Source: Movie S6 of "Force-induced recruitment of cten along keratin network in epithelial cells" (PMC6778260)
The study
The authors pull on colonies of cultured epithelial cells with a micrometre-sized glass needle and film how fluorescently tagged tensins, proteins found at focal adhesions and thought to link integrins to actin, behave under strain. The needle is placed on a neighbouring sacrificial cell and slowly moved away, so strain reaches the filmed cell through cell-cell contacts; the needle does not touch the analysed cell.

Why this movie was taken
It is the drug-treatment test. MDCK (dog kidney epithelial) cells express GFP-tagged cten (tensin 4) and are treated with cytochalasin D (label +CD; 2 µM in the matching figure), which disrupts actin filaments. Left: apparently a transmitted-light view of the cell layer and needle. Right: cten fluorescence in greyscale, spinning disk confocal, 40× objective, 37 °C. The clock is in minutes:seconds, 00:00 to 03:35, over 44 frames. Scale bar probably 10 µm, as in the matching figure; not stated for the movie.

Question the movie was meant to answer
How is cten distributed before and during stretch when actin is disrupted, and does that distribution change?

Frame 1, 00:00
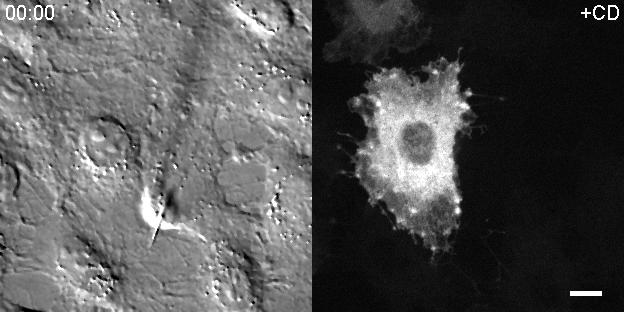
These MDCK cells form an epithelial sheet in which cadherin junctions couple neighbours and integrin adhesions grip the substrate, both normally tied to contractile actin. Cten sits at this interface: its C-terminal SH2 and PTB domains can bind phosphotyrosine proteins and integrin β tails, but unlike larger tensins it lacks the N-terminal actin-binding region (PMC12383349). Any dependence of its localization on actin may therefore be indirect, through tension or partner proteins. The needle stands on a neighbour that carries at most a trace of signal, just beyond the lower flank of the bright cell, so pulling should load that cell through their shared contact. The test is whether strain can still reorganize cten once cytochalasin D, which caps barbed ends and disrupts filaments, has compromised the actin network.

At time zero, most GFP-cten is spread through the cytoplasm, brightest around the nucleus, where the cell is probably thickest, and weaker within the nucleus itself. Small bright foci persist, mainly along the margin; they may be residual adhesions or aggregates, and shape alone cannot decide. No long cten-decorated fibres are evident. The ragged border and thin, beaded processes fit a cell whose cortex has partly collapsed and retracted from attachment points, though no untreated cell is shown for comparison. This is the baseline for the stretch.

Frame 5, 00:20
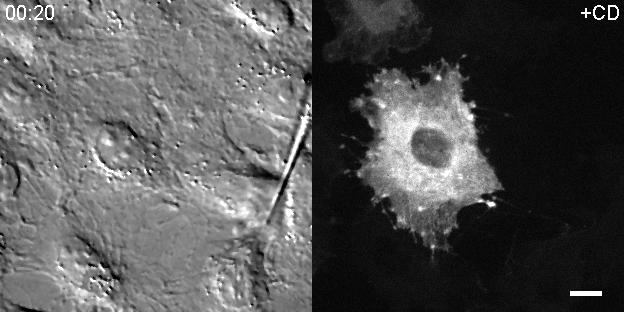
Pulling on the neighbour loads the cten cell through their contact, so the junctions still transmit force despite cytochalasin D. Little moves by 00:05, but by 00:10 the withdrawing needle has already dragged the flank foci about 4 µm (if the bar is 10 µm), and by 00:20 the near flank is drawn into a pointed corner roughly 12 µm out. The nucleus follows by about 4 µm and tilts toward the pull. The far margin gives way too: its body edge retreats 2–3 µm and its beaded tips 1–2 µm, while the dim, thin lower lobe stays in place. The pull has therefore already crossed the whole cell, and the far attachments are compliant rather than rigid. Residual actin, or keratin filaments linked through desmosomes, may carry this strain inward.

Cten stays mostly cytoplasmic, with no clear fibres lining up along the stretch. The brightest spots near the corner look like the two flank foci already present at the start, dragged outward and drawn together, rather than newly recruited cten. Cytoplasmic signal falls by roughly 10–15% between the nucleus and the pulled flank and below the nucleus, but not behind it. Thinning of the stretched side or a focus shift would explain that, so it is not evidence that cten relocated.

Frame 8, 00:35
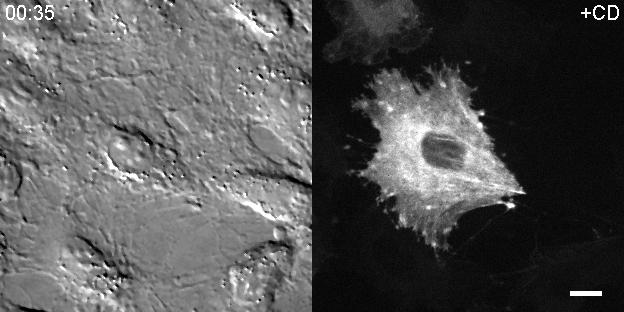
Under continued pulling, GFP-cten now appears on linear structures aligned with the load, so disrupting actin has not abolished its response to strain. The loaded corner is drawn out roughly another 7 µm (if the bar is 10 µm), and the nucleus follows and flattens slightly across the pull. Faint streaks appear near the corner and across the nucleus by 00:25. By 00:35 they form distinct fibres converging on the corner, with finer curved streaks toward the lower lobe.

Seconds are too short for new synthesis, so cten probably binds from the abundant cytoplasmic pool, although gathering and straightening of filaments that already carried some cten could contribute. Keratin is a strong candidate scaffold: it resists cytochalasin, forms a cage around the nucleus and connects to desmosomes. Nothing here labels it, however, and residual actin or membrane folds remain possible. Most cten is still diffuse, and marginal foci persist.

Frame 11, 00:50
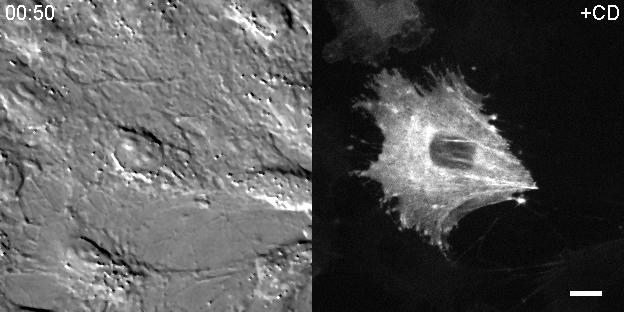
GFP-cten builds up further on fibres bearing the load. The strand over the upper part of the nucleus sharpens and brightens by 00:40–00:45, while the loaded corner advances only about 1 µm (if the bar is 10 µm). That lag favours continued binding from the cytoplasmic pool over simple gathering of pre-labelled filaments, though a small focus shift could contribute. By 00:50, a further roughly 3 µm of pull leaves more strands running from the nuclear region into the corner, with others along the upper flank.

The nucleus moves about 3 µm with the corner and its long axis now lies close to the pull, but it hardly lengthens. The strands probably carry load around and past it, as a perinuclear keratin cage could; residual actin remains possible. The far body edge creeps about 1 µm after the nucleus, so the cell is dragged a little as well as stretched between its far attachments and the junction.

Faint streaks also become clearer beyond the lower flank. The very dim neighbour there is being pulled as well, so it probably gathers its own trace of GFP-cten on load-aligned filaments.

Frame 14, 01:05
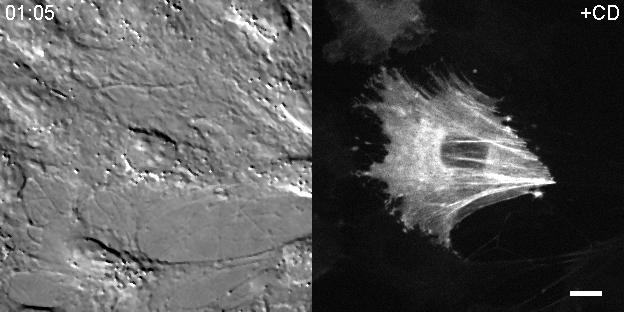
The load spreads through more of the cell, and GFP-cten extends its recruitment along the paths that carry it. As the corner advances about 6 µm at a nearly steady pace (if the bar is 10 µm), the faint streaks toward the lower lobe become a continuous bright arc joining the lobe to the corner. The lobe's foci, still until the last few frames, now begin to slide 1–2 µm toward the pull, so the arc loads this attachment as it brightens. Strands passing below the nucleus merge into the arc, and others sharpen along the upper flank. The cytoplasm between the nucleus and corner looks dimmer between strands, consistent with cten leaving the local soluble pool, though thinning of the stretched region could also do this.

Behind the nucleus, cten stays mostly diffuse, although that region lengthens about as much, 1.6 µm, as the region in front. Lengthening alone therefore does not decide where strands form. The far body edge also retreats about 2 µm, so its attachments keep yielding. The nucleus moves about 4 µm but hardly lengthens, again suggesting that the strands shield it. Long, smooth paths that curve around the nucleus and meet at the junction fit a tensed keratin network, but a residual actin bundle could look similar. The pulled, very dim neighbour below also shows clearer aligned fibres.

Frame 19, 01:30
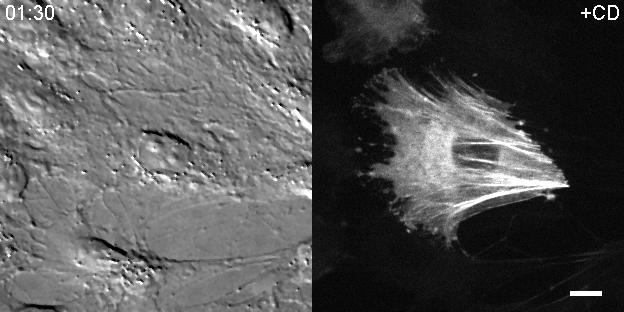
The cell is still being pulled, but more slowly, and it now gives way at its far side more than it stretches, while cten keeps concentrating on strands that are already loaded. The corner advances about 4 µm in 25 s (if the bar is 10 µm), while the arc to the lower lobe thickens and brightens and the strands over the nucleus stay sharp. The nucleus moves about 3.5 µm without clearly lengthening, so the region between it and the corner gains less than 1 µm. Cten gain there probably reflects sustained tension more than new extension, although strands drawing together could contribute.

The far body edge retreats about 2.5 µm, more than half of the corner's advance, and its beaded tips move 1–1.5 µm. The cell layer beyond them shifts in the same direction by up to about 1.5 µm in transmitted light. Load is therefore passing through this cell into the next ones, probably across their junctions, and does not end at a fixed grip on the substrate. Behind the nucleus the cell lengthens by only about 1 µm. Cytoplasmic cten there dims modestly, yet few clear fibres form directly behind the nucleus. That could be thinning or loss from the soluble pool to the strands. Recruitment seems to need a load-bearing scaffold, not just deformed cytoplasm; whether that scaffold is keratin or residual actin remains open.

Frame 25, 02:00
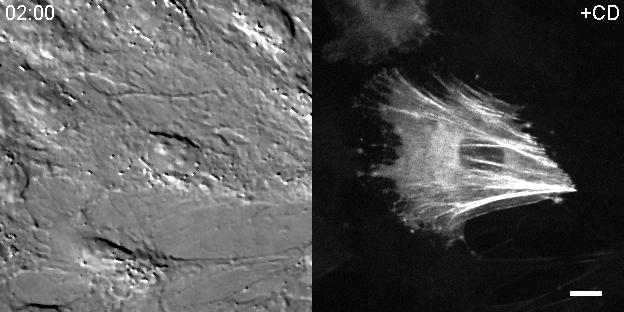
The pull reaches its limit and the cell starts to relax, but cten stays on the stress-bearing strands. The loaded corner advances about 3 µm by 01:50 (if the bar is 10 µm), stalls, then recoils about 1 µm by 02:00, suggesting the needle has stopped or reversed; partial slip at the junction could look similar. The strands remain straight and bright, so this small unloading causes no evident cten release. Most stretch is still present, so reversibility is untested.

Before the recoil, cten-marked strands sharpened along the upper flank and back toward the far upper margin. The scaffold therefore now spans much of the cell, while cytoplasm directly behind the nucleus remains largely diffuse.

The far cell edge draws inward by only about 1 µm more, and its beaded tips by less than 1 µm, so the slow yielding of the far side is ending as the pull stops. The tips lag behind the edge, so residual adhesions or junctions probably hold them while the softened edge gives. Keratin remains a plausible but unproven scaffold.

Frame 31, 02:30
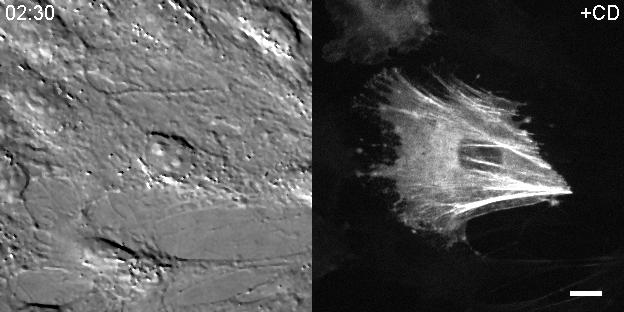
The cell is now held near its maximum stretch and begins to unload only at the end, and cten stays on the strands that carry the load. The corner barely moves until 02:20, then recoils about 1 µm by 02:30 (if the bar is 10 µm). The nucleus hardly follows, so this shortening falls mainly between nucleus and junction. The strands stay straight, so they are probably still under tension.

Cten gains no obvious new strands during the hold, suggesting that recruitment has slowed or approached a plateau once extension stops. The strands over the nucleus and along the upper flank dim by only about 5%. The dim GFP-cten cell beyond the upper margin, which is barely loaded, loses about the same fraction, so bleaching or slight focus drift is enough to explain the change. The pulled neighbour below keeps its faint fibres, and the cytoplasm of the bright cell does not clearly brighten. Nothing here calls for cten release, and reversibility still awaits a larger unloading.

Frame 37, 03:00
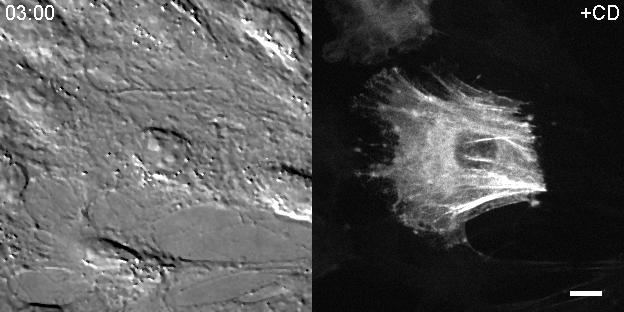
Tension drops abruptly and the cell springs back, but GFP-cten leaves the strands much more slowly than the cell shortens. The loaded corner recoils about 6 µm between 02:30 and 02:35 (if the bar is 10 µm), then only about 2 µm more by 03:00: a fast elastic phase followed by slow creep. Needle return or partial failure of the neighbour's attachment could cause this. The corner stays pointed and well beyond its starting position, so some junctional load probably remains.

The nucleus retreats just over 1 µm and rounds up clearly: its short axis widens from about 9 to 11 µm, roughly half of that within the first 5 s, so the stretch had been squeezing it elastically. The strand above it bends sharply beyond its front edge, as if partly slackened, yet still carries cten, so binding outlasts at least a partial loss of tension. The arc and the strands near the corner lose some contrast at the recoil itself, which shortening and thickening could explain. The corner strands and the strand over the nucleus then fade gradually while perinuclear cytoplasm brightens. Slow cten release would explain that later trend; bleaching alone is unlikely, because the dim neighbour above hardly changes, but a thicker, rounder cell could still shift strands out of focus. Full reversibility remains untested.

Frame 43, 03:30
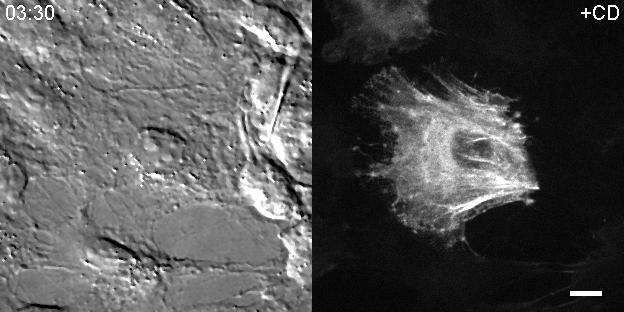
The cell's load is released further as the needle comes back, yet GFP-cten stays on strands that are going slack. The loaded corner holds until about 03:15, so the slow creep had nearly settled, then recoils 2–2.5 µm by 03:30 (if the bar is 10 µm). The needle reappears only at 03:30, with the neighbouring cell layer buckled into folds just beyond the loaded edge. This favours needle return over junction failure for this second release, and probably for the first.

The upper flank retracts too, and its straight strands turn short and wavy. The strand over the nucleus curls and loses about 30% of its contrast, while the nucleus slips back only about 1 µm. The arc to the lower lobe is shorter but keeps most of its cten and runs smoothly to the corner, which is still pointed, so some tension probably remains there.

Cten on the wavy strands suggests that, once bound, it does not need full tension from moment to moment, or unbinds over tens of seconds or longer. The dim cell beyond the upper margin does not fade over this interval, so bleaching does not explain the dimming over the nucleus. Partial cten release from the slackest strand fits, but a curling strand could also leave the focal plane.

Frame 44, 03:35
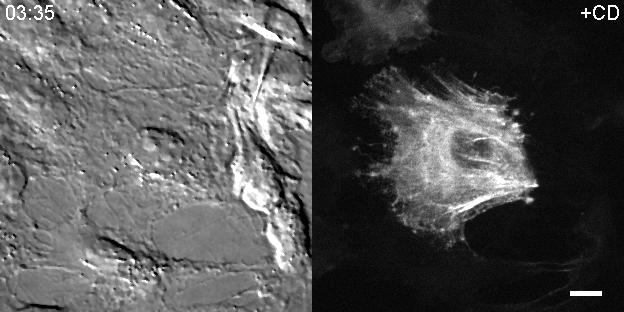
The returning needle unloads the neighbours much more than the cten cell, and GFP-cten remains on its strands as the movie ends. The cell layer beyond the corner shifts back about 3–4 µm in 5 s (if the bar is 10 µm) and its folds tighten, while the loaded corner retreats less than 1 µm. The neighbours' buckling probably absorbs most of the needle's return, because a slack sheet transmits little push. Faint fibres in the neighbour beyond the lower flank also bow, consistent with lost tension there.

The cten cell still keeps its pointed corner, smooth arc and curled strand over the nucleus. Its far margin has not returned to its starting place either, so much of the corner's remaining displacement is a shift of the whole cell. That could reflect residual load, slow viscous recovery or lasting rearrangement.

Overall, with cytochalasin D present, stretch moved mostly diffuse cten onto load-aligned strands, so an intact actin network appears unnecessary for this response, although actin loss is not shown. Keratin remains the leading but unlabelled candidate scaffold. Complete reversal is not seen, and the recording stops too soon to exclude slow release.

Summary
Cell-cell junctions carry the needle's pull from a neighbour into the cten cell, and on through it: its far attachments yield rather than hold. At 00:00, with cytochalasin D present, GFP-cten is mostly diffuse in the cytoplasm, with small marginal foci. From about 00:10 the junctional corner is drawn out, eventually by roughly 35 µm if the bar is 10 µm, while the far body edge is dragged about 10 µm after it and cells beyond shift too. Faint cten streaks appear by 00:25 and clear strands by 00:35. They brighten and spread until about 01:50, forming an arc between the lower lobe and the corner, with others over the nucleus and along the upper flank. Within a minute or so, cten probably binds from the existing cytoplasmic pool, although bundling of sparsely labelled filaments may add to the signal. Keratin would suit as a cytochalasin-resistant scaffold, but nothing here labels it. The cell recoils quickly at 02:35 and more slowly afterwards. By 03:35 some strands curl and the one over the nucleus has lost about 40% of its contrast, yet all the main ones keep cten and the cell remains extended.

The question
The movie answers this for the drug-treated cell. With actin-disrupting drug present, cten is largely diffuse before stretch (00:00). Its distribution clearly changes during stretch, moving onto load-aligned strands by 00:35 and more strongly at 00:50 and 01:30. A dim expressing cell beyond the upper margin, much less deformed, forms no strands, whereas an even dimmer neighbour that is pulled does, which argues against time or illumination alone as the cause. Intact actin therefore seems unnecessary for recruitment. The movie shows neither actin loss nor an untreated cell, so residual actin cannot be excluded here. In companion movies labelled without the drug, cten is also mostly diffuse at rest and forms similar strands under stretch, so the drug need not have set the starting pattern. There the strands coincide with keratin 18 bundles, and many run apart from F-tractin-labelled actin. Reviews likewise cite cten accumulating on tension-bearing keratin (PMC12383349, PMC10305691). Frames 03:00 and 03:35 show retention after partial unloading, not full reversibility.

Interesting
First, cten keeps a history of load. The corner lies in nearly the same place at 00:50 and 03:35, and because the far edge has moved in, the cell is actually shorter at 03:35, yet the lower arc is much brighter. An unloaded companion cell without the drug label loses its strands over about three minutes, so slow unbinding is likely; lasting filament bundling could add to it. I am confident of the difference, less of the cause. FRAP during hold and after full release, with a filament co-label, would separate them.

Second, the nucleus is squeezed rather than pulled out. Its long axis shifts from across the pull to along it by 00:50, then it barely lengthens, but its short axis narrows from about 11 to 9 µm and widens again within 30 s of the 02:35 recoil. Shielding by strands and sideways squeezing may act together. Confidence is moderate; 3D nuclear imaging with keratin depletion would test it.

Third, cten favours paths joining attachments to the junction, while the cytoplasm directly behind the nucleus stays largely diffuse although it lengthens as much as the front between 00:50 and 01:05. Filament tension, rather than general deformation, may be the cue. This is tentative; cutting single strands with a laser and tracking their recoil and cten would test it.

